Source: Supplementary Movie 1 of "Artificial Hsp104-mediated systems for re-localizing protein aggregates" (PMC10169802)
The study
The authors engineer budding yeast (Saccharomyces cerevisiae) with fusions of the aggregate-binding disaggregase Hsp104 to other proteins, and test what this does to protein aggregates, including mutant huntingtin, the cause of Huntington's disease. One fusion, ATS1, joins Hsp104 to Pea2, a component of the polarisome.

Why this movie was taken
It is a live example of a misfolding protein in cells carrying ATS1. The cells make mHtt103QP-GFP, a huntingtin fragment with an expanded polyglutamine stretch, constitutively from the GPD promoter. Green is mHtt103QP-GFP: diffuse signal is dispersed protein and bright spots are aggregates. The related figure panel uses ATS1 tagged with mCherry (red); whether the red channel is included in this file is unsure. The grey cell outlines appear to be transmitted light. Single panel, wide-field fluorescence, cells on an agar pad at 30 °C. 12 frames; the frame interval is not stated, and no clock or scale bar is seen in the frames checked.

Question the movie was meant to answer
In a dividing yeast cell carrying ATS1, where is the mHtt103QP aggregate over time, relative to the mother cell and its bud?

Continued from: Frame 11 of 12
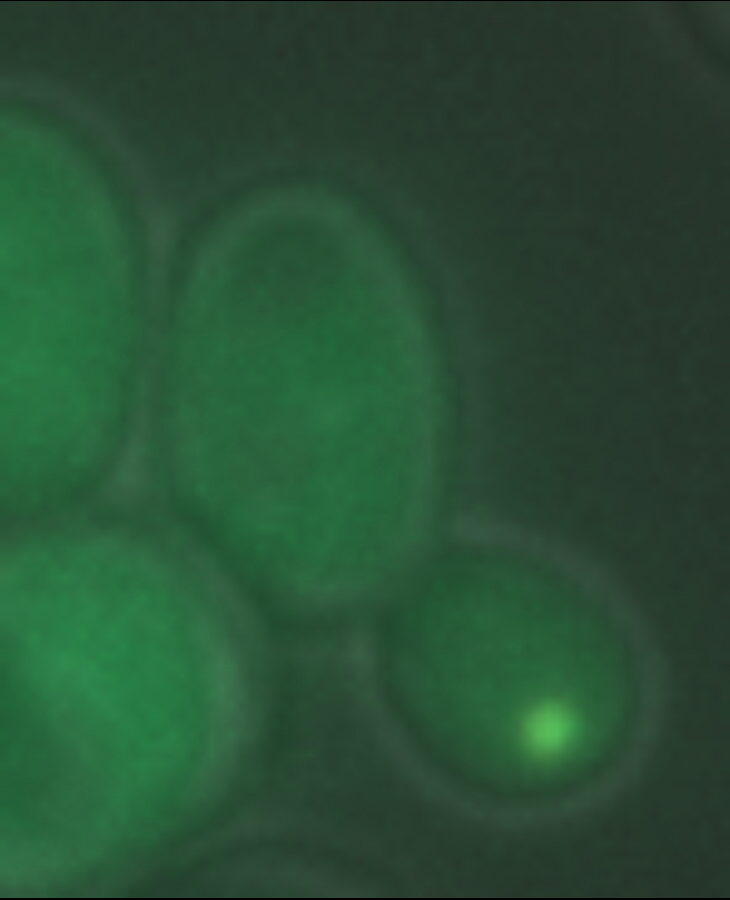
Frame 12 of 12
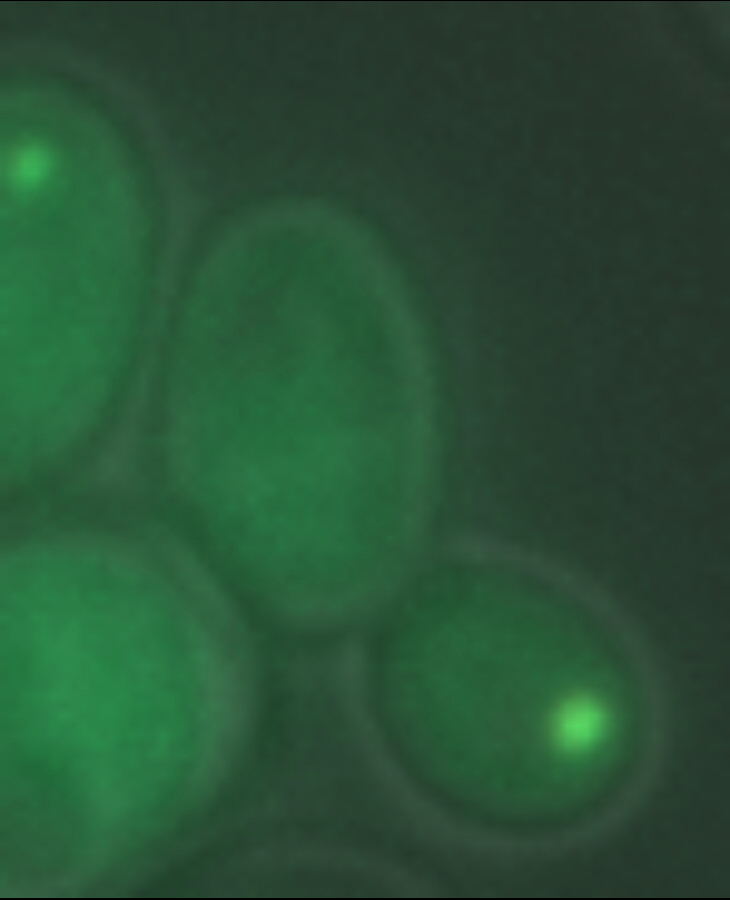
The daughter keeps the mHtt103QP aggregate in its far half, and the mother again shows none, so the aggregate has not returned through the neck. The aggregate has moved somewhat more than half its width, mostly sideways, staying about three-quarters of the way along the bud. This fits capture in a broad distal zone, possibly through ATS1, or confined diffusion, better than fixation to one point at the tip. Two frames there cannot establish a stable tether.

The aggregate's mHtt103QP is bright and compact again while its ATS1-mCherry signal has hardly changed, so frame 11's dimming was probably focus and ATS1 remains associated. No net dissolution is visible.

The left neighbour now shows a distinct spot of mHtt103QP with ATS1 signal, making an aggregate there convincing, although its earlier faint spots may not have been the same one.

The movie ends with the aggregate in the daughter after a long wait in the mother. In other yeast work, daughters do not usually inherit huntingtin inclusions (PMC6749095), so the outcome is unusual, but without a control this cell cannot prove that ATS1 caused it.

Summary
Budding yeast divides by building a daughter through polarised secretion, connected to the mother by a narrow neck. Here the mother makes mHtt103QP-GFP continuously, so dispersed protein coexists with a compact aggregate that Hsp104 can bind. ATS1 adds Pea2, which could link that aggregate to the polarity machinery.

In frames 1–4 the mother held one aggregate at one end, without a definite bud. A probable bud appeared beside that end in frame 5 and was clear by frame 6. It enlarged through frame 9 and filled with dispersed mHtt103QP, while the aggregate stayed in the mother, nearing the neck in frame 9. By frame 10 the aggregate was just inside the bud. It lay deep in the bud's far half in frame 11 and remained there in frame 12, still compact. A second signal, almost certainly ATS1-mCherry, lay on the aggregate in every frame. A much weaker patch of it marked the budding corner in frame 4 and the far end of the growing bud in frames 6–8, and a faint separate spot lay in the bud's far half in frames 9 and 10. Dimming in frames 4 and 11 reversed and affected mHtt103QP far more than ATS1, so focus explains it better than dissolution. The interval is unknown, so speeds cannot be given.

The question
The aggregate was in the mother through frame 9, first near the future bud site and then beside the neck. It was in the bud in frames 10–12, ending about three-quarters of the way to the tip, with no bright spot left in the mother. The movie answers the location question clearly for this one cell; frames 9, 10 and 11 are decisive. The mechanism is answered only partly. ATS1 appears at both the aggregate and the growth site, and movement through the neck and then outward fits ATS1-linked transport or capture, but the two pools stayed apart for many frames, so binding both was not enough for immediate entry. Diffusion or organelle attachment could also explain the move. The authors' legend credits ATS1 and says aggregates are usually retained without it, but this file contains no control cell, and completed cell separation is not shown.

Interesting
1. The aggregate, already carrying ATS1, occupied the budding end before a bud was clear. It might be held at an early polarity site, or a vacuole might have crowded it there. Confidence in the position is high, in a causal link low. Imaging Bem1 or Cdc42-GTP with the aggregate, and scoring bud sites in many cells with and without the Pea2 part, would test this.

2. Passage came late, when the bud was large and rounded and the ATS1 patch had left its tip. In other work the polarisome loses its tip focus at this stage and later reappears at the neck (PMC6737964). Entry might depend on that reorganisation, organelle inheritance or chance arrival at the neck. The delay is clear and the loss of the tip patch moderately so, but a link between them is a guess. Septin, nuclear and vacuole markers could time entry, and conditional Myo2 or formin mutants, or acute actin disruption, could test transport.

3. The mother showed no new bright aggregate in frames 10–12, although dispersed mHtt103QP remained. In another huntingtin yeast model a newly budded cell needed about 90 minutes to form an inclusion (PMC6749095), so these few frames may simply be too short, or the existing aggregate may have collected the aggregation-prone protein. Confidence is moderate, because small or out-of-focus aggregates could be missed. Following emptied mothers in z-stacks over several divisions, with Hsp104 and Rnq1 prion status controlled, would test this.

